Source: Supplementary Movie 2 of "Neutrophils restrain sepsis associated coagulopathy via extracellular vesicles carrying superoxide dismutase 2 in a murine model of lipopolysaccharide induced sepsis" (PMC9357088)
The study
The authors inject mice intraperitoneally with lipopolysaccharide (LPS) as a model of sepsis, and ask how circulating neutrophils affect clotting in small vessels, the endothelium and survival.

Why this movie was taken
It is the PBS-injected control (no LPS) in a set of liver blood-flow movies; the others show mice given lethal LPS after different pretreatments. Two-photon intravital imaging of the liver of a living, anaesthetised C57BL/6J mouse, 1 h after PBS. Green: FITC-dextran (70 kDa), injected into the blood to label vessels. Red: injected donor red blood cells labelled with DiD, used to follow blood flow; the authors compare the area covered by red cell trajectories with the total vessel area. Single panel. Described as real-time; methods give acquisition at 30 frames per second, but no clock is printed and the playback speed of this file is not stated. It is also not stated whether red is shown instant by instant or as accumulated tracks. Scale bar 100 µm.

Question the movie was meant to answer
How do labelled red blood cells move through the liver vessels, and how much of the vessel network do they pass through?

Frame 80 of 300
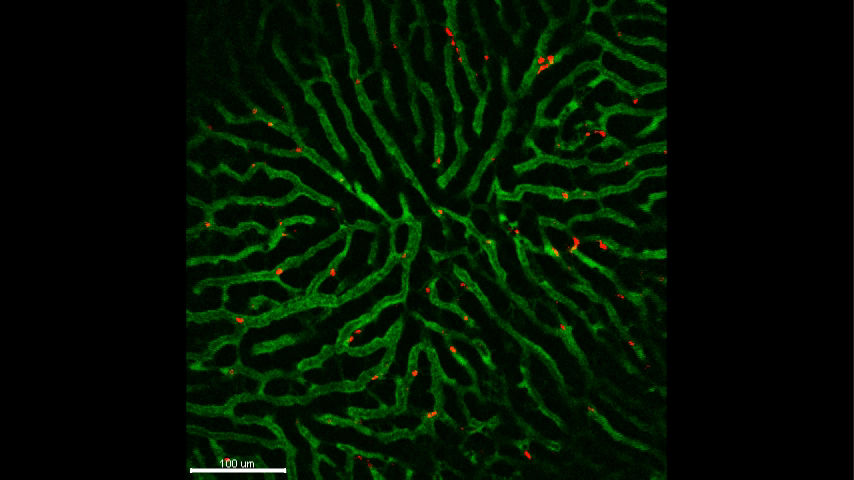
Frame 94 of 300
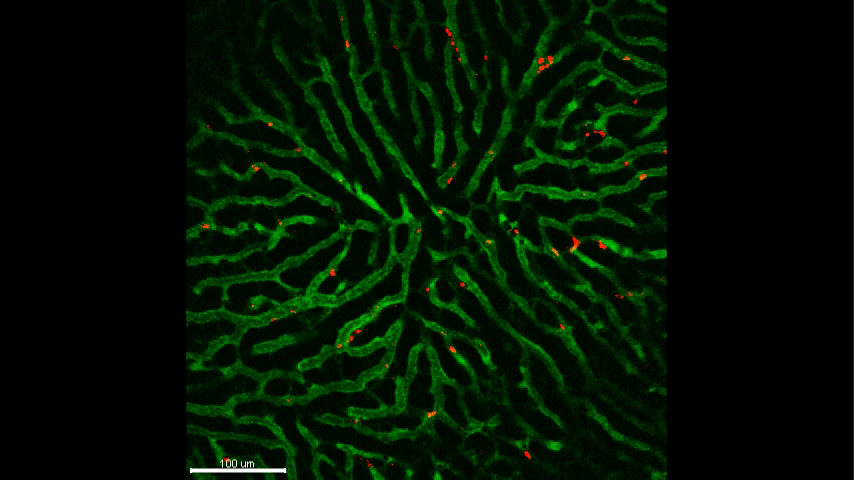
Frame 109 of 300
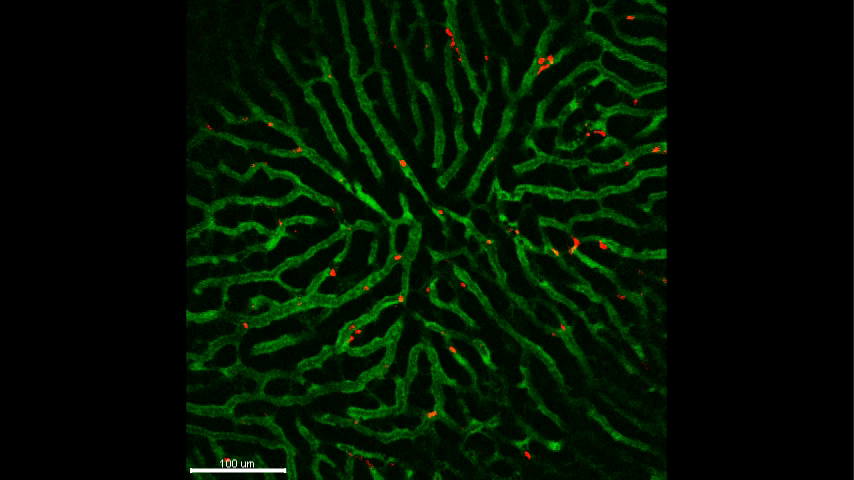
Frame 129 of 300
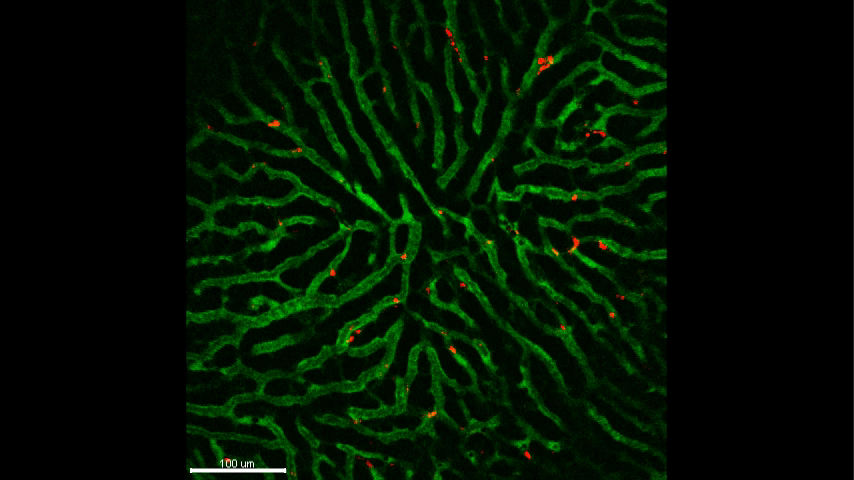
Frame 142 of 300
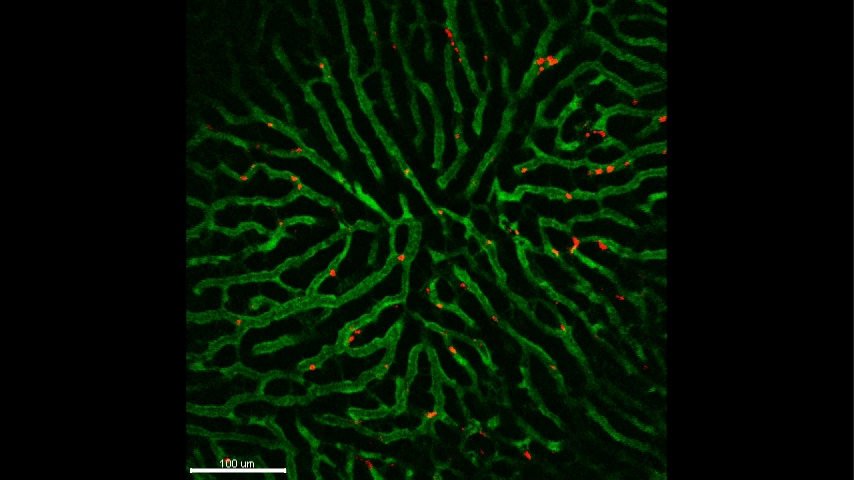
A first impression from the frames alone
One sinusoid of a PBS control almost stops behind a probable unlabelled cell while neighbours flow briskly. Seen: a round dark spot sits at the bend from about frame 71 and slips inward along the branch near frame 107. The dextran bands then keep their order and creep only about 13 µm in 80 frames, while cells in nearby sinusoids move tens of µm per frame. Known: leukocytes are stiffer than red cells and can plug sinusoids. Inference: one cell can hold a whole column nearly still without LPS, so single-sinusoid plugging has a non-zero baseline that the LPS comparison must subtract. The cell's identity and any clot are not shown.

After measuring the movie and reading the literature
One liver vessel stalls in a healthy mouse
In a mouse given only saline, a round unlabelled body parked at a fork in one tiny liver vessel without blocking it, and when it slipped into one arm the blood column there almost stopped while the stem kept flowing; this was seen once, and the cause is not proven.

What could not be tested comes first: no marker identifies the body, no depth or wider view excludes a block further on, and the recording ends before release. The stop is seen; its cause is inferred.

In a control mouse without LPS, one sinusoid nearly stops. At frames 53-60 a dark, round body about 7 µm wide comes down the stem and halts at a fork. It parks at the mouth of the lower arm for over forty frames, yet the arm's pattern keeps changing completely (frame-to-frame correlation 0.01-0.11). At frame 107 the body enters. The column slows over about three frames (8.6, 12.1, 1.8, 0.5 px) and then creeps only 13-14 µm by frame 191, with correlation 0.94-0.96, while the stem goes on flowing. Bright plasma collects behind it, and drift is below a third of a pixel.

The first reader was right about the creep but wrong about direction: the motion is away from the hub. The clock is uncertain. Live frames hold only 12-16% of the red positions newly added in the panels, so the stall may be nearer 15-20 s than 3 s.

A jammed leukocyte is the best explanation, at about 60%. A dark segment of equal darkness lies where the measured shifts would carry the body. Several measurements go against it. The segment stops where the arm is about 7.8 µm wide, ahead of a 5 µm narrowing rather than in it. The arm darkened before entry. A second lodged body in this movie left without stopping its branch, so the count is one stop from two lodged bodies. Four other sites showed no clear entry-then-stop. Packed red cells or a lost pressure difference remain possible.

The wider claim is partly supported. Low-change area is 1.4-2.4% in this PBS field and 12-17% in the LPS field, but with one field each and a measure that is not specific for stalls. One event cannot give a plugging rate. The paper already compares LPS with a PBS group whose ratio is about 0.73, and neutrophil depletion in PBS mice leaves that ratio about the same. Its cumulative panels colour half of this arm from the start, so they cannot show the later stop.

Brief baseline stalls are known in mouse brain capillaries. What remains new is one liver example with its onset resolved, a new case of a known kind. Ly6G and F4/80 labels, with every frame kept, would decide.

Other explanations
1. Packed red cells, or loss of the pressure drop at the downstream node, with the body merely carried in (about 25%). For: the arm darkens before entry (66 against 89.5, frames 94-104), the dark segment is long, and it is not at the narrowest point. Against: flow still passed until the body entered.
2. Small platelet or fibrin aggregate (about 8%). Against: round, freely carried. Not testable without labels.
3. Block beyond the field edge (about 6%). For: positions below 40 stop at the same time, and the branch leaves the field. Against: timing with the entry.
4. Focus shift, drift or frozen frames (about 1%). Against: drift at most 0.3 px and the stem still fluctuates.
5. Kupffer cell: unlikely, since the body arrives with the flow.

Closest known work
Nearest opened: PMC10495839 (passages), brain capillary stalls at baseline in mice, most under 8 s, found partly by correlating successive frames. Same: brief stalls of single vessels without disease. Differs: brain, cause unlabelled. What is left as new is one liver example with the onset resolved.
PMC1550823 (opened, passages): rat liver after cecal ligation; sticking leukocytes and non-perfused sinusoids counted against 0 h. Differs: counts, no onset.
PMC2410252 (opened): mouse liver after acetaminophen; sinusoids with flow and adherent leukocytes counted.
PMC2409446 (opened): refers to leukocytes temporarily halted in sinusoids, washed out from rat livers; no flow.
PMC11710454 (abstract only): neutrophils obstruct about 2% of cortical capillaries in an Alzheimer mouse model.
Older liver microscopy of leukocyte plugging and intermittent sinusoidal flow is recalled from memory and was not located.

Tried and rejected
The other bend with two red spots, (350-360, 332-340), keeps fluctuating and is not the branch meant. Whole-recording lag-1 autocorrelation is too coarse (PBS 22%, LPS 62% of vessel area above 0.5), mixing slow and stopped flow. Montages at 4 other sites, 2 in PBS, gave no clear entry-then-stop. The frame-subsampling test failed in the argatroban movie, where panels do not cover the live frames. 'Wedged at the narrowest point', in my first report, is withdrawn: the width profile in a check contradicts it.

